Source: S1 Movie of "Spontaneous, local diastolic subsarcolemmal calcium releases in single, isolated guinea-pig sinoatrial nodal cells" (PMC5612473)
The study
The authors isolate single pacemaker cells from the sinoatrial node of guinea-pig and rabbit hearts, image calcium in them while they beat spontaneously, and compare the two species, at baseline and during beta-adrenergic stimulation with isoproterenol.

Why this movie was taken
Confocal line scans sample only a narrow line of a cell, so calcium was also filmed in two dimensions with a high-speed camera. This is one guinea-pig cell under control conditions (no isoproterenol), at about 35 °C. It is loaded with the calcium indicator Fluo-4 (grey levels, brighter when calcium is higher). Single panel, widefield fluorescence, 63x oil lens, 512 x 160 pixels. Acquisition was at 100 frames per second; it is not stated that each movie frame is one camera frame, though if so the 352 frames span about 3.5 s. No clock or scale bar is seen in the frames supplied. Small bright spots outside the elongated cell are not identified by the paper.

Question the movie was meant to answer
How does the calcium signal vary over time and across the different parts of a spontaneously beating cell?

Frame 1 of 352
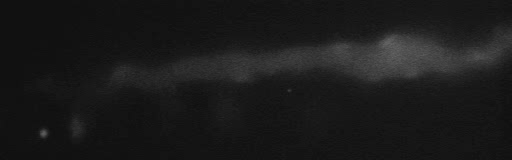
This is a single pacemaker cell from the guinea-pig sinoatrial node, a long, thin myocyte that fires without any outside stimulus. From other work, its membrane depolarizes slowly between beats, driven by the funny current, calcium currents and inward sodium-calcium exchange current. The last of these can be boosted by local calcium release through ryanodine receptors on the sarcoplasmic reticulum (SR) (PMC3695077). At threshold, L-type channels carry the action potential upstroke, and the calcium they admit triggers wider SR release. SERCA then pumps calcium back into the SR while the exchanger expels the rest, resetting the cell. Fluo-4 reports the cytosolic part of this cycle, and filming the whole cell tests whether calcium rises everywhere together, as a travelling wave, or in local patches before the beat.

Fluo-4 is dim along the spindle, so the cell is probably between beats with cytosolic calcium low. It is not quite even: the rim of the swollen part and a few spots along the body and nearer arm are slightly brighter. These may be local releases late in the interval, but one frame cannot separate them from uneven thickness or dye. The swollen part as a whole glows more than the tapering arm, but widefield light sums through depth, so this may reflect thickness, perhaps around the nucleus, or dye content rather than higher calcium. Later frames must be judged against each region's own baseline.

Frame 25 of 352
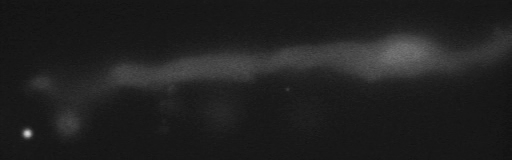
The pacemaker cell has fired a beat: between frames 2 and 5 (about 30 ms if each is one camera frame), Fluo-4 rises along the whole spindle. A near-simultaneous rise fits an action potential opening L-type channels throughout the membrane and triggering SR release, rather than a slow wave from one end. The far arm is the last to brighten at frame 3, but by less than one frame at half-rise.

Calcium then falls fast by frame 13 and more slowly to frame 25, as SERCA and the sodium-calcium exchanger probably clear it. How close it is to rest cannot be read from frame 1, because objects outside the cell are darker there too.

The rounded swelling follows a different course. It is dimmer than the adjoining cytoplasm near the peak but the brightest region from about frame 10 on. Thickness or dye content alone, suggested earlier, would not reverse that order. It is probably the nucleus, which in ventricular myocytes gains calcium late through nuclear pores and loses it slowly because most SERCA that could remove it lies outside, in the outer nuclear membrane and SR (PMC6373492).

The cell also contracts: the far shoulder of the body and the swelling move toward each other around frames 5–7, and the far tip bends into a hook, both reversing by about frame 12.

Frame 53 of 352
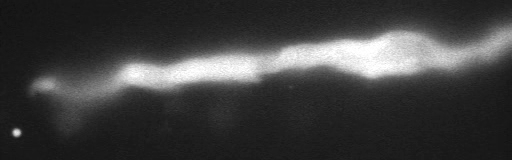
The pacemaker cell completes its recovery, releases calcium locally and fires a second beat. From frame 25 to 44 Fluo-4 drifts down, most clearly in the swelling, which loses much of its excess over the cytoplasm. This slow loss fits a nucleus draining its calcium into a cytosol already cleared by SERCA and the exchanger.

Against this decline, small patches flare and fade: at the corner beside the swelling (frames 31–33), on the body's upper edge and mid-body (41–43), and most strongly at the swelling's margin toward the nearer arm (45–48). Each stays put for two to four frames. They are probably ryanodine-receptor releases, starting well before the beat; in rabbit pacemaker cells such releases begin while the previous transient is still falling (PMC3695077). The nearer arm brightens from about 48.

Between frames 51 and 53 calcium jumps along the entire spindle, including the arms, as expected if an action potential opens L-type channels and triggers SR release throughout. The swelling is once more dimmer than the surrounding cytoplasm, so its lag repeats, strengthening the nuclear reading. The half-rises are 48 frames apart, about two beats per second if each is one camera frame.

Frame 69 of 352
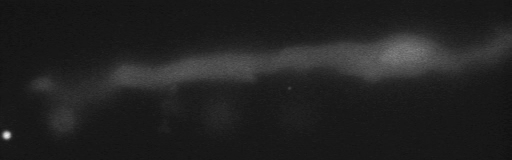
The pacemaker cell is clearing the calcium of its second beat and relaxing from a contraction. Fluo-4 falls along the whole spindle with no retreating front, steeply from frame 54 to 61 and more slowly to 69; half the rise is lost about five frames after the peak. The steep phase probably combines the end of SR release with uptake by SERCA and extrusion by the exchanger, whose inward current would help drive the next depolarization. Pumping slows as calcium falls.

The swelling now shows its crossover: it nearly matches the cytoplasm at frames 56–58, stands out slightly by 61 and clearly by 64. Cytoplasmic calcium drops past it while it lags, as expected of a nucleus exchanging calcium through its pores.

As calcium peaks, the far shoulder and the swelling move toward each other, coming roughly a tenth closer at frames 54–56, and the far tip bends into a hook; both largely reverse by 58–60. Opposite movement of the two ends shows shortening rather than drift, probably driven by calcium binding troponin. The thin segment behind the tip peaks and fades on nearly the same schedule as the body, so it gives no sign of slower calcium removal there.

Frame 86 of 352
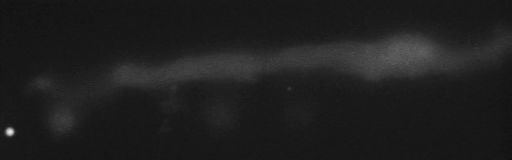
The pacemaker cell is in the quiet interval between beats, still lowering its calcium. From frame 69 to 86 Fluo-4 fades gradually along the spindle and arms, with no new upstroke or travelling front. Cytoplasmic calcium is probably nearing its diastolic level, where SERCA and the sodium-calcium exchanger have less to remove and any leak from the SR increasingly offsets them.

The swelling fades more than the adjoining cytoplasm, and its edge softens as the two converge. This repeats the slow loss after the first beat, as expected if nuclear calcium diffuses out through pores as the cytosol falls.

The membrane is presumably depolarizing now, but Fluo-4 cannot show voltage. A few small patches interrupt the decline: beside the swelling toward the nearer arm at 70–71, at the corner at 73, at the far shoulder at 83 and at the swelling's margin at 85–86. The corner and margin also lit before the second beat, so these are probably brief ryanodine-receptor releases at recurrent sites. They are sparse, last one or two frames and do not spread. The one at 73 comes only about 19 frames after the calcium peak, so release is not confined to the end of the interval.

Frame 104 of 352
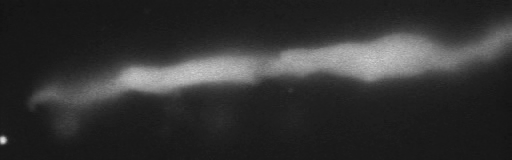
The pacemaker cell fires its third beat, and this time calcium becomes patchy over a dozen frames before the global rise. A spot lights on the body's upper edge beside the swelling at 86–88, another farther along that edge at 89–90, the corner beside the swelling at 91–93 and the far shoulder at 92–93. By 95 small bright spots lie along the body's upper edge and either side of the corner, the nearer arm has begun to brighten, and by 98 the body is mottled while the far arm stays dim. These are probably ryanodine-receptor releases, whose calcium could drive inward exchanger current and hasten threshold. The mottling at 98 could instead be an uneven start to action potential-triggered release, but the earlier, separate spots could not.

Between 98 and 100 calcium rises throughout, as expected of L-type entry triggering SR release, and it peaks at 100–101; by 104 it is already falling and the swelling nearly matches the cytoplasm. The interval since the second upstroke is about 47 frames.

The far tip hooks and the body shortens again as calcium peaks, confirming contraction rather than drift.

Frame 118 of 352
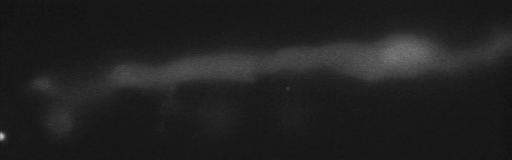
The pacemaker cell is clearing its third calcium transient and relaxing. Fluo-4 falls along the whole spindle, steeply from frame 104 to 109 and more gradually to 118. With no retreating front or clear patchy release, SERCA and the sodium-calcium exchanger are probably lowering calcium throughout the cell as SR release ends.

The swelling emerges by 106–109 and remains the brightest region at 118, although it also dims. This third repeat fits a nucleus equilibrating slowly with the cytosol; its relative prominence does not require new release.

The body lengthens again: its far shoulder and the swelling move apart, both close to their resting places by 107–109, and the hooked tip opens by 106. Movement of the two ends in opposite directions is what relaxation after shortening should produce as calcium leaves troponin, and is not whole-cell drift. The tip outlasts the thin segment behind it in brightness, but its changing shape and focus prevent a firm claim of slower calcium removal there.

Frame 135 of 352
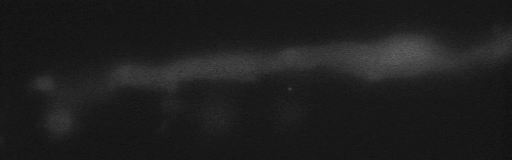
The pacemaker cell is late in its third recovery, and a small calcium release starts before the next beat. From frame 118 to 132, Fluo-4 drifts down along the whole spindle with no upstroke, travelling front or clear local release. The swelling loses about a third of its excess over the cytoplasm and its edge blurs, the slow equilibration expected of a nucleus.

At frames 134–135, a small brighter patch appears midway along the body's upper edge, absent at 132. It is probably a local ryanodine-receptor release from the SR, and the sodium-calcium exchanger would turn such calcium into inward current during diastole. The evidence is modest: the patch is weak, and the far tip and bodies outside the cell sharpen too, so a slight focus change could contribute. The corner beside the swelling, which released before the second and third beats, does not brighten measurably here. With the last two intervals 47–48 frames, the next beat should be near.

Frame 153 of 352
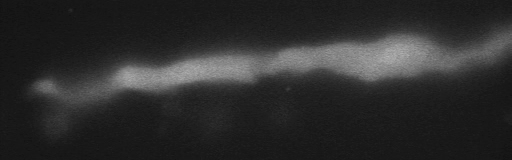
The pacemaker cell fires its fourth beat, again preceded by local calcium release. The mid-body patch of frame 135 fades by 138. At 140–141 a spot lights on the body's upper edge beside the swelling, where one appeared before the third beat, and the nearer arm brightens from 140 on. The corner beside the swelling flares at 143 and grows through 145, with smaller spots on the opposite edge, while the far arm stays dim. The return of the corner and upper edge strengthens the case for favoured clusters of ryanodine receptors. Their calcium probably feeds inward exchanger current, though the last of these spots could still be the first uneven part of triggered release.

Between 145 and 148 calcium rises throughout the cell, about 48 frames after the third upstroke, as expected of L-type entry triggering SR release. The swelling has a bright rim and dimmer interior at 147, which fills by 150, supporting delayed calcium entry into a nucleus. The far tip hooks again as the body shortens. By 153 calcium is falling everywhere, and the swelling slightly outshines adjoining cytoplasm.

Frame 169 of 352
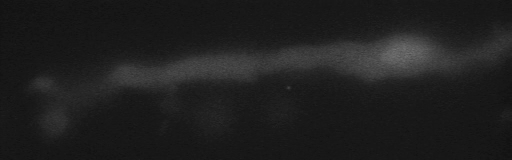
The pacemaker cell is clearing its fourth transient, and its local release sites have gone quiet. Fluo-4 falls along the whole spindle, fastest to about frame 161 and more slowly to 169, without a retreating front, as expected if SERCA and the sodium-calcium exchanger work along the cell's length. The blurred bodies just outside do not fade with it, so dimmer illumination or bleaching cannot explain the fall.

The swelling stands out by 156–158 and stays well above the cytoplasm at 169, though it dims too: a fourth repeat of the slow decay expected of a nucleus.

The corner beside the swelling, bright before this beat, fades with the body and shows no new spot. In other cardiac cells, ryanodine receptors stay refractory while the SR refills, which could keep release sparse early in recovery here, although the corner did fire once about 19 frames after the second peak. Blur could still hide small events.

The far shoulder and swelling ease apart over the first frames, as the contraction finishes relaxing.

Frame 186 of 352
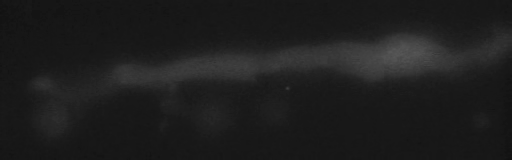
The pacemaker cell is in late recovery from its fourth beat, and local calcium release has resumed while the rest of the cell drifts toward its diastolic level. From frame 169 to 186, Fluo-4 fades slowly along the body and arms, with no upstroke or travelling front. This fits SERCA and the sodium-calcium exchanger having less calcium left to remove, increasingly balanced by leak.

The swelling dims more than the cytoplasm beside it, and its boundary softens until it only modestly outshines the body. This fourth convergence is again what a nucleus draining into a low-calcium cytosol should show.

A distinct spot lights on the body's upper edge near the swelling at frames 176–177, about 28 frames after the calcium peak, and is gone by 180. Spots also appeared there before the second and third beats, so this is probably a recurrent ryanodine-receptor cluster. A second patch follows at the swelling's margin toward the nearer arm at 183–184, the site that flared before the second beat. The corner beside the swelling has not clearly brightened. With the fourth upstroke about 40 frames back, earlier intervals predict the next beat within roughly ten frames.

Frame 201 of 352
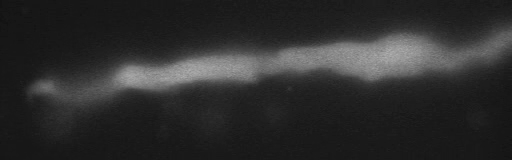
The pacemaker cell fires its fifth beat, preceded by the clearest local calcium release so far. The nearer arm begins to brighten at 187–188, while the body is still at its low level, and small spots appear on the upper edge beside the swelling at 190–191. The corner beside the swelling lights at 191 and grows strongly through 193, while the far arm and most of the swelling stay dim and the body is only faintly patchy. This corner was bright before earlier beats, so a recurrent ryanodine-receptor cluster, probably releasing together once the SR has refilled, is now well supported. Its calcium should drive inward exchanger current and help reach threshold. It starts about four frames before the half-rise, early for release triggered by the action potential, though without a voltage record this cannot be excluded.

Between 194 and 196 calcium rises throughout, about 48 frames after the fourth upstroke. The body brightens in several places at once at 194, with no front spreading from the corner.

Calcium falls steeply by 201, when the swelling, slightly dimmer than its neighbour at 196, begins to outshine it. The far tip hooks and the body shortens again.

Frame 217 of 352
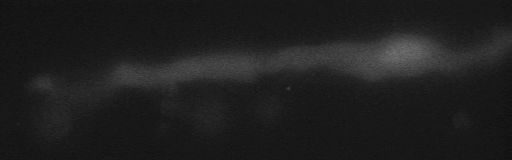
The pacemaker cell is clearing its fifth calcium transient, and the corner that released before the beat now recovers with the rest of the cell. Fluo-4 falls along the body and both arms without a retreating front, steeply to about frame 209 and more slowly to 217, as expected if SERCA and the sodium-calcium exchanger lower calcium along the whole length.

The corner beside the swelling fades in step with nearby cytoplasm and shows no second release. It therefore stood apart in when its calcium rose, with no obvious difference in removal. This fits ryanodine receptors that must recover, and an SR that must refill, before local release can resume, although blur could hide small events.

The swelling is distinct by frames 204–206 and clearly brightest by 212–217 while dimming itself, a fifth repeat of slow nuclear equilibration. The hooked tip opens and the far shoulder and swelling return to their resting separation by about 204–206, consistent with a contraction relaxing as calcium leaves troponin.

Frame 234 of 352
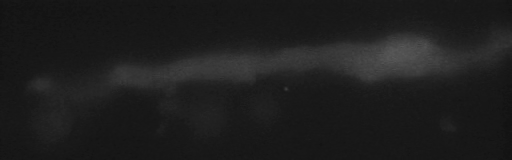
The pacemaker cell is late in its fifth recovery, edging toward diastolic calcium with a few local releases. From frame 217 to 234 Fluo-4 fades slowly along the spindle with no upstroke or travelling front. SERCA and the sodium-calcium exchanger are probably approaching balance with calcium leak.

The swelling loses more signal than the adjoining body, and its outline melts into the cytoplasm by 231–234. This fifth convergence again fits a nucleus draining into a cytosol that was cleared first.

A small spot appears on the far shoulder at frame 228 and is gone within a frame or two. It is faint, but the shoulder lit at the same place at frames 83 and 92–93, so a recurrent ryanodine-receptor cluster is more likely than noise. At 234 a clearer patch lights at the swelling's margin toward the nearer arm, where release was also seen at 45–48 and 183–184. The corner that led the last beat has not visibly fired again. Earlier intervals put the next upstroke near frame 243, leaving about ten frames for further release.

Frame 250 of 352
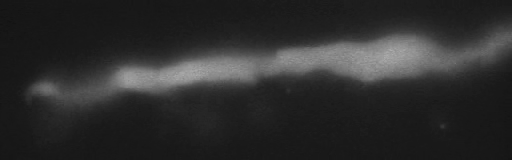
The pacemaker cell fires its sixth beat, about 49 frames after the fifth upstroke, but this time the corner beside the swelling does not visibly lead. The margin patch of frame 234 brightens at 235 and fades by 237. At 239 small patches appear on the far shoulder and mid-body, and from about 240 the nearer arm brightens. At 241–242 weak patches lie on the body's upper edge near the swelling and midway along the body, while the corner is only slightly raised. Ryanodine receptors probably release calcium from several sites, with the earliest one varying between beats. The arm's rise spreads over about four frames, slower than the global upstroke that follows, so it is probably local release rather than the start of the action potential.

By 245 calcium is high along the whole spindle, as L-type entry triggering SR release would produce. It stays high at 247 and has fallen steeply everywhere by 250, when the swelling roughly matches the cytoplasm, on course for its usual nuclear lag.

The body shortens most and the far tip hooks at 246–247, after calcium has risen, and both are largely reversed by 250–251, as a calcium-driven contraction should be.

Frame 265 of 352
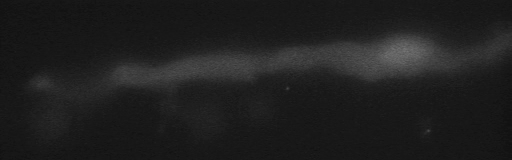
The pacemaker cell is clearing its sixth calcium transient, and recovery looks the same although the corner beside the swelling did not visibly lead this beat. Fluo-4 falls along the body and both arms without a retreating front, with the largest drop by frame 253 and a slower decline to 265. Where release starts therefore seems to matter little for recovery, as expected if SERCA and the sodium-calcium exchanger are spread along the cell. The exchanger's inward current probably supports the early part of the next depolarization.

The swelling begins to stand out by 253–255 and is clearly brightest by 260–265 while dimming itself, a sixth repeat of slow nuclear equilibration.

No patch of renewed release appears at the corner, shoulder or upper edge, consistent with ryanodine receptors recovering and the SR refilling, though blur could hide small events. The hooked tip opens mostly by 255 and the swelling eases back from the far shoulder by about 254, as the contraction finishes relaxing.

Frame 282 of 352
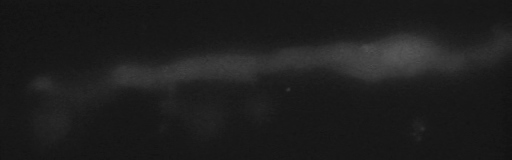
The pacemaker cell is late in its sixth recovery, and a small calcium release starts ahead of the next beat. From frame 265 to 279, Fluo-4 sinks slowly along the body and both arms without an upstroke or travelling front. SERCA and the sodium-calcium exchanger are probably nearing balance with leak as cytosolic calcium approaches its diastolic level.

The swelling loses the most signal, and its outline merges into the cytoplasm by 279–282, a sixth convergence of the kind expected from a nucleus draining late.

At 281–282 a small spot appears on the body's upper edge next to the swelling, absent at 279, while the corner shows no clear brightening. The same spot lit before the third, fourth and fifth beats (86–88, 140–141, 190–191), so a recurrent ryanodine-receptor cluster is probably releasing there as the SR refills. Earlier intervals place the next upstroke near frame 292, so this release comes about ten frames ahead, in time for the exchanger to convert it into inward current.

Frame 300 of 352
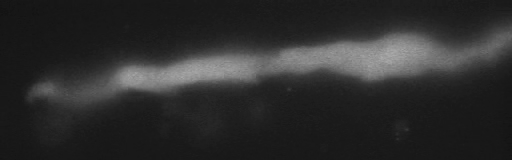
The pacemaker cell fires its seventh beat, about 50 frames after the sixth, and this time local release is clearly separate from the beat. At frames 284–286 a spot lights on the body's lower edge midway along. By 288 it is gone and the corner beside the swelling glows instead, having started at 286 and peaked at 287–288. Weaker patches lie along the lower edge at 285–286, but the bright spots do not join, so these look like separate ryanodine-receptor clusters rather than one travelling wave. The corner's release does creep a short way along the lower edge by 290, so neighbouring clusters may recruit each other. It has faded by 291, with the whole cell still low. This weakens the earlier alternative that corner brightening is merely the first action potential-triggered release. The exchanger probably turns such calcium into inward current late in diastole, though voltage is unseen.

The nearer arm and body become patchy at 291–292, and by 294 calcium is rising along the whole spindle, with the swelling's interior dimmer than its rim, as expected of a lagging nucleus. Calcium peaks at 295–296, the interior fills by 297, and the body shortens and the far tip hooks most at 296–298. By 300 calcium is falling steeply everywhere.

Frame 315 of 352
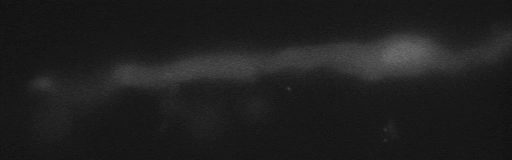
The pacemaker cell is clearing its seventh calcium transient, and the sites that released early now behave like the rest of the cytoplasm. Fluo-4 falls along the body and both arms without a retreating front, fastest to about frame 305 and more slowly to 315, as expected if SERCA and the sodium-calcium exchanger work along the whole length.

The corner that released separately at 286–289 is about as bright as its neighbours at 300 and fades with them. Its early release therefore left no visible deficit in the beat. The local SR may have lost little calcium or refilled quickly, although calcium diffusing in from neighbouring cytoplasm could hide a deficit. Neither this corner nor the mid-body lower edge fires again, consistent with post-beat refractoriness.

The swelling stands out by 303–305 and is clearly brightest by 310–315 while dimming itself, a seventh repeat of slow nuclear equilibration. The hooked tip opens into a rounder end by 303–305, as the body regains its resting length, so relaxation is complete while calcium is still falling.

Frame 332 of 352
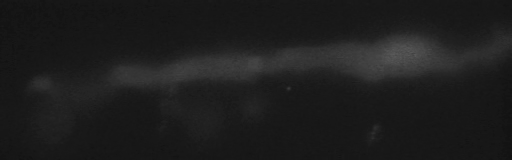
The pacemaker cell is late in its seventh recovery, and local calcium release is resuming before the next beat. From frame 315 to 332, Fluo-4 sinks slowly along the body and arms with no upstroke or travelling front, as SERCA and the sodium-calcium exchanger probably approach balance with leak. The swelling loses the most signal and its outline blurs into the cytoplasm, a seventh convergence consistent with slow nuclear draining.

At frame 326 a small patch brightens on the body's upper edge and has largely faded by 327–329. It lies where the patch of 134–135 appeared before the fourth beat, so this may be a recurrent site. At 332 a separate patch lights midway along the body, absent at 330, close to but not quite on the lower-edge site of 284–286, while the corner beside the swelling stays quiet. Separate ryanodine-receptor clusters are probably firing as the SR refills. The 326 patch is very brief, so confidence is moderate. Earlier intervals predict the upstroke near frame 343, making these releases well placed to add inward exchanger current in late diastole.

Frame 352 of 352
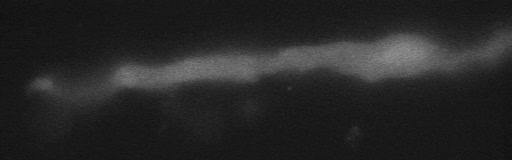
The pacemaker cell fires its eighth beat, about 49 frames after the seventh, again after local calcium release. The mid-body patch of frame 332 has nearly gone by 335. Two patches on the upper edge light at 334–335 and the corner beside the swelling at 335–337, its brightness then creeping along the lower edge and still faint at 339. This ryanodine-receptor cluster has now released before most of the later beats, the sixth excepted. It starts about seven frames before the half-rise, and its calcium probably adds inward exchanger current late in diastole, though without a voltage record this cannot be shown to set the beat's timing. The nearer arm brightens from 338.

Frame 342 catches the early upstroke: Fluo-4 rises unevenly along the body and nearer arm, while the far arm lags, as it has at the foot of every earlier beat. The difference shrinks to less than a frame by half-rise. An action potential should cross the cell almost instantly, so the order probably reflects where diastolic release has already raised calcium, with the far arm releasing least. By 345 calcium is high throughout, the swelling dimmer than its neighbour and the far tip hooked as the body shortens. By 352 calcium has fallen steeply and the swelling is brightest, its eighth nuclear-like lag. Beats are thus regular and nearly cell-wide, while the release sites before them vary.

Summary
This guinea-pig sinoatrial cell beats without outside stimulus. From other work, slow diastolic depolarization, carried by funny, calcium and sodium-calcium exchange currents, reaches threshold. L-type entry then triggers SR release, and SERCA and the exchanger clear the calcium. The movie shows only the calcium part.

Fluo-4 rises eight times, with upstrokes near frames 4, 52, 99, 147, 195, 244, 294 and 343. Intervals are 47–50 frames, or roughly 0.5 s (about two beats per second) if each frame is one camera frame. Calcium peaks two to three frames after the rise begins, loses half its rise in about five more, then drifts down until the next beat. The swelling, probably the nucleus, lags each time: it matches or trails the cytoplasm near the peak, then outshines it (frame 265) before partly converging (frame 186). Small patches, probably ryanodine-receptor release, precede every beat whose preceding interval is shown. The cell contracts with each transient: the far shoulder and swelling come about a tenth closer as calcium peaks, then part again.

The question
Largely answered for calcium. Over time, the signal is regular, with a fast, nearly cell-wide rise and a two-phase fall without a retreating front (104 to 118, 250 to 265). Across the cell, it is uneven in three ways. Local patches appear between beats, sometimes as early as 19 frames after a peak (73) but mostly in the last 10 to 15 frames, most clearly at 191–193 and 284–289, the latter fading by 291 before the upstroke. The swelling follows a slower course, taking about 22 frames rather than 15 to lose nine tenths of its rise. At the foot of every beat the nearer arm leads, brightening for several frames beforehand in the seven preceded by a full interval, and the far arm trails; by half-rise they differ by less than a frame. The movie cannot show whether local release sets beat timing, because voltage is unseen. Widefield blur hides small events, and fronts faster than about one frame per cell length cannot be followed.

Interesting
1. The same sites release again and again. The corner beside the swelling fires before most beats, though it does not visibly lead the sixth; the upper edge, far shoulder and the swelling's margin also recur. They may hold favoured ryanodine-receptor clusters. In rabbit pacemaker cells, such releases vary from beat to beat and their average timing predicts the next beat (PMC3695077). Confidence in recurrence is high, in its influence on timing low. Confocal imaging with voltage recording, then ryanodine or exchanger block, could test it.

2. The swelling lags in all eight beats. In a second guinea-pig cell filmed by the same authors, a sharply bounded round region likewise stays dim at the peak and fills later. In ventricular myocytes the nucleus follows the cytosol mainly by diffusion through pores (PMC6373492). A nucleus of this kind could average calcium over beats, perhaps informing gene regulation. The lag is firm; its nuclear identity is probable. A DNA dye and a nucleus-targeted calcium sensor would test it.

3. The far tip hooks and the body shortens with every transient. Such movement distorts calcium read at a fixed line, as the sideways shift in a line across the cell shows, but it comes with or after the calcium peak and so cannot explain the far arm's earlier lag. Confidence in contraction is high. Blebbistatin with a calcium-insensitive reference dye would separate movement from calcium.

